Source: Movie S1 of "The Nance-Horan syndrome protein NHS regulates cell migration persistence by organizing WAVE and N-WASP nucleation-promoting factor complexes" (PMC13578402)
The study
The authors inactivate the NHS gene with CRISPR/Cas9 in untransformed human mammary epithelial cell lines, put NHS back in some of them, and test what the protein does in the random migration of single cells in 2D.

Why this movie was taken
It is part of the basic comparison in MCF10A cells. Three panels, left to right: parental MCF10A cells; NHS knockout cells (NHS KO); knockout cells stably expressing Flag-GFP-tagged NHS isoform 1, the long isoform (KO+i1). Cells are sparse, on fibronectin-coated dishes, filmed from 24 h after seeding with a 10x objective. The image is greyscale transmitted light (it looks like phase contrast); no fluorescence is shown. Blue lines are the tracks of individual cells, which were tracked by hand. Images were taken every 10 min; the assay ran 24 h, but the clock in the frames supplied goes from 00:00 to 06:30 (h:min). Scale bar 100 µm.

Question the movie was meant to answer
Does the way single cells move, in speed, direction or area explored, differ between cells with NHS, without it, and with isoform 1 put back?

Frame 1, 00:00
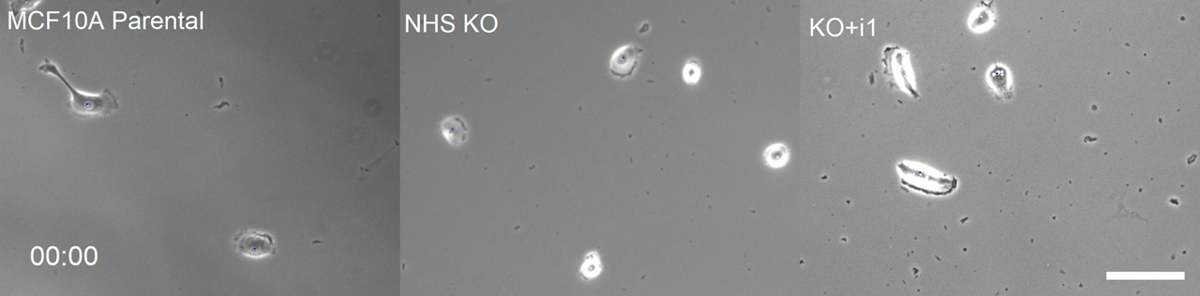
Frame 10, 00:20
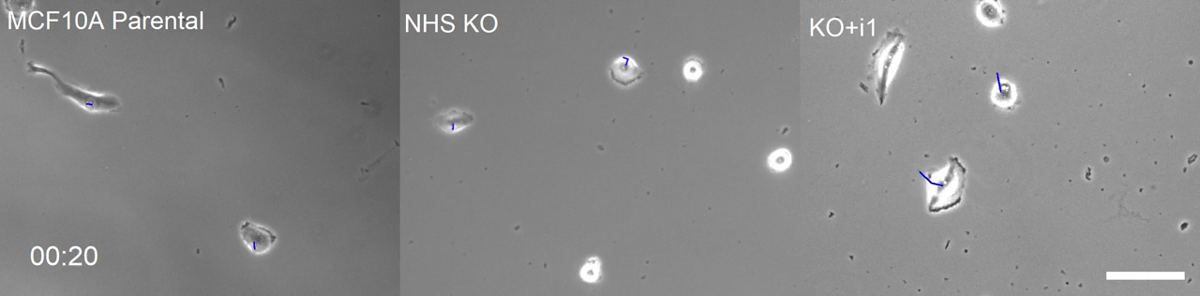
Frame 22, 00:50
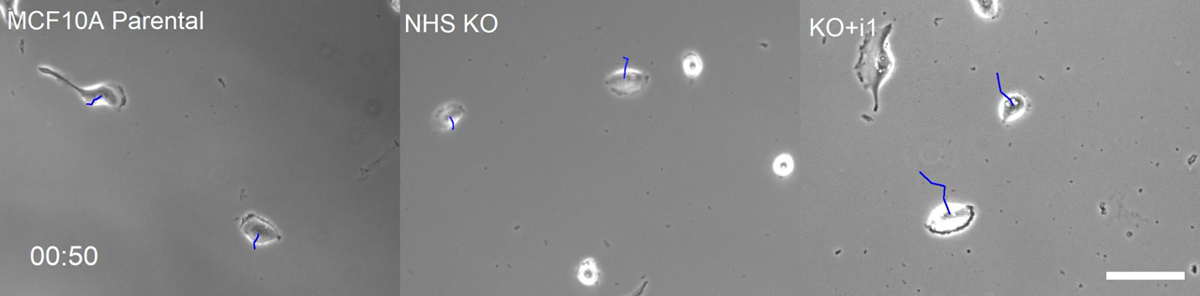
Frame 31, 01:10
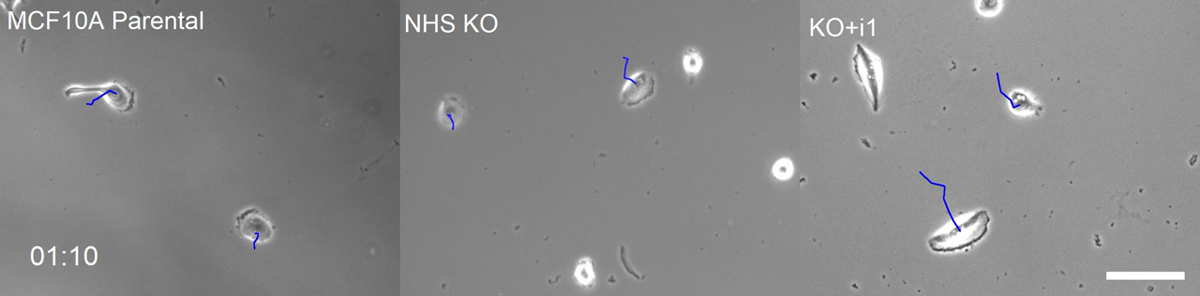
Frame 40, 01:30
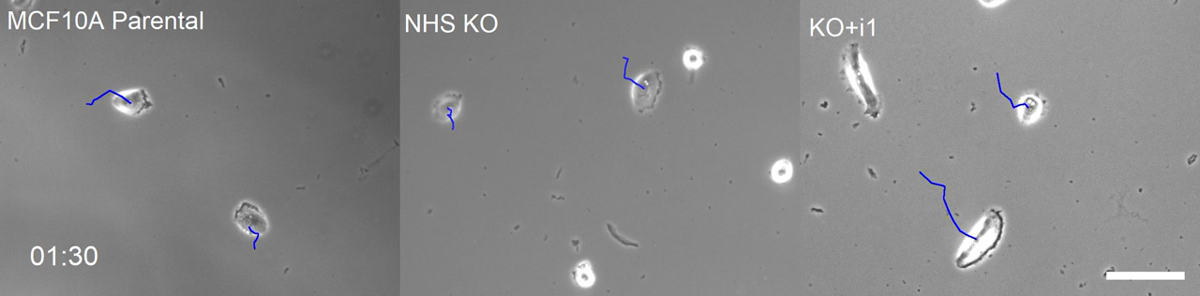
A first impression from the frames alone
Knockout cells keep making fronts but their paths stay curled in a small area. Seen: both knockout tracks fold back on themselves. By 06:30 the cells lie about 20–55 µm from their starts, against 105–270 µm for parental and 65–185 µm for rescued cells. Knockout cells still form faint crescents and take single steps up to about 1.4 µm/min, so step speeds overlap between panels. Inference: losing NHS may shorten how long one front stays dominant more than it blocks protrusion, with slower mean speed adding to the effect. Known: loss of the relatives NHSL1 or NHSL3 has been reported to raise persistence, so an opposite sign for NHS would be notable. Two cells per panel cannot establish this.

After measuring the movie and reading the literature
Cells lacking NHS loop back near their start
Both tracked breast cells without the NHS protein keep crawling but curl back close to where they began, which is the loss of directional persistence that the source paper itself reports.

What could not be tested comes first: front lifetime was not measurable, the paper's figure images were not available, and only two cells per panel carry tracks.

MCF10A cells crawl behind a crescent-shaped lamellipodium, and how long they hold a course decides how much ground they cover. Both tracked cells without NHS crawl and form crescents, but 2 of 2 return near their start. Net displacements over 6.5 h are 24 and 54 µm for knockout, 103 and 270 µm for parental, 68 and 182 µm for rescued cells. The first reader's distances are right, and drift or repeated frames do not explain them.

Slowness is not the whole cause in this film. One parental cell is as slow as a knockout cell but travels 103 µm, and over 100 µm of path knockout cells advance 0.34 and 0.43 of it against 0.51-0.82. Against this, the groups overlap at 50 µm of path, one rescued cell loops (net/path 0.21), and both knockout cells would rank lowest by chance one time in fifteen. The hTERT-HME1 film agrees weakly: 6 and 17 µm net against 46 and 81 µm, but one knockout cell barely moves, so only one tests direction at matched path, where it is lower. The films illustrate the effect; they do not prove it.

The paper does establish it. It cites this film for knockout cells exploring a limited territory, and reports reduced persistence, no significant knockout speed change, full rescue by isoform 1, and agreement in two hTERT-HME1 clones, with 90 and 66 cells. The reader's idea that slower speed adds to the effect is thus unsupported.

The sign opposite to relatives is genuine: loss of NHSL1 (PMC8478917; PMC10272187) or NHSL3 (PMC11696792) raises persistence. But zebrafish nhsl1b promotes protrusion lifetime (PMC11871229), and the NHS result is the paper's own.

What may be left is how direction is lost. Knockout cells keep direction over 10-40 min about as well as the others, then curl: long-lag direction is below a sign-flip null in 2 of 2 knockout cells (P 0.012-0.042) and 0 of 4 others. This is post hoc and uncorrected, the net-displacement version holds in only one knockout cell, a rescued cell turns a full circle, and Movie S2 does not clearly repeat it. Front rotation is therefore a lead at about 0.12.

Conclusion: observation confirmed, broad reading already the paper's headline, front mechanism untested, interest low.

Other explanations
1. Choice of illustrative cells or small number: chance of both KO cells ranking lowest is 1/15 here, so it may exaggerate the film. As the sole cause about 0.07, given the paper's population data.
2. Lower speed alone: in S1 parental cell 5 is as slow as a KO cell (0.51 µm/min) yet moves 103 µm net, and the gap remains at 100-150 µm of path. Not excluded in S2, where one KO cell moves at 0.10 and the other at 0.28 µm/min against 0.27 and 0.38 for parental. As sole cause about 0.05.
3. Clone effect: one MCF10A KO clone, but i1 rescues it and two HME1 clones agree. About 0.03.
4. Drift, tracking or timing artefact: drift at most 4.2 µm in sum, repeats only pad the film, recovered tips follow the drawn lines. About 0.02.
5. Front rotation rather than early front loss (rival to the mechanism only): moving-step autocorrelation at 90 and 120 min is below a sign-flip null in 2 of 2 KO cells (P 0.012-0.042) and 0 of 4 others (P 0.17 or more). Against: post hoc, 12 tests uncorrected; net displacement against sign-flip gives P = 0.009 for one KO cell but 0.22 for the other; a rescued cell turns -451 degrees net; S2 KO cell 2 is only -0.08 at 120 min. About 0.25.

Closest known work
PMC13578402 (source, opened): same film and effect, quantified with clones and rescue. It leaves only front lifetime and turning handedness, which I saw in no text or legend.
PMC8478917 (opened): NHSL1 knockout in B16-F1 raises persistence by 51-53% and speed by about 52%. Same kind of assay, relative of NHS, opposite sign.
PMC10272187 (opened): NHSL1 depletion in MCF10A raises persistence; PPP2R1A depletion lowers it, like NHS KO.
PMC11696792 (opened): NHSL3 loss in MCF10A and depletion in HME1 raises persistence. Same lines and assay, opposite sign.
PMC11871229 (passages opened): zebrafish nhsl1b promotes protrusion length and lifetime and controls speed and persistence in vivo; a relative with a positive role on protrusions, so a positive sign in the family has a precedent.
PMC8073056 (passages opened): Arpin loss raises persistence, opposite to NHS.

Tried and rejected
First tip extraction gave false jumps of up to 5 µm/min; replaced in a check. Movie S2 extraction in a check also jumped (4.8 µm/min); replaced by a step-limited version, now overlaid and following the drawn paths. Front-angle segmentation merged with label text, panel edge and debris; its polarity numbers are not used. Turn permutation was not significant for the KO cells (P = 0.34 and 0.09). A check stopped with an error after the S2 result; the rest was rerun in a check. Untracked-cell centroids are rough, two KO cells are largely rounded, and the parental one was lost, so they are not used as evidence on persistence.

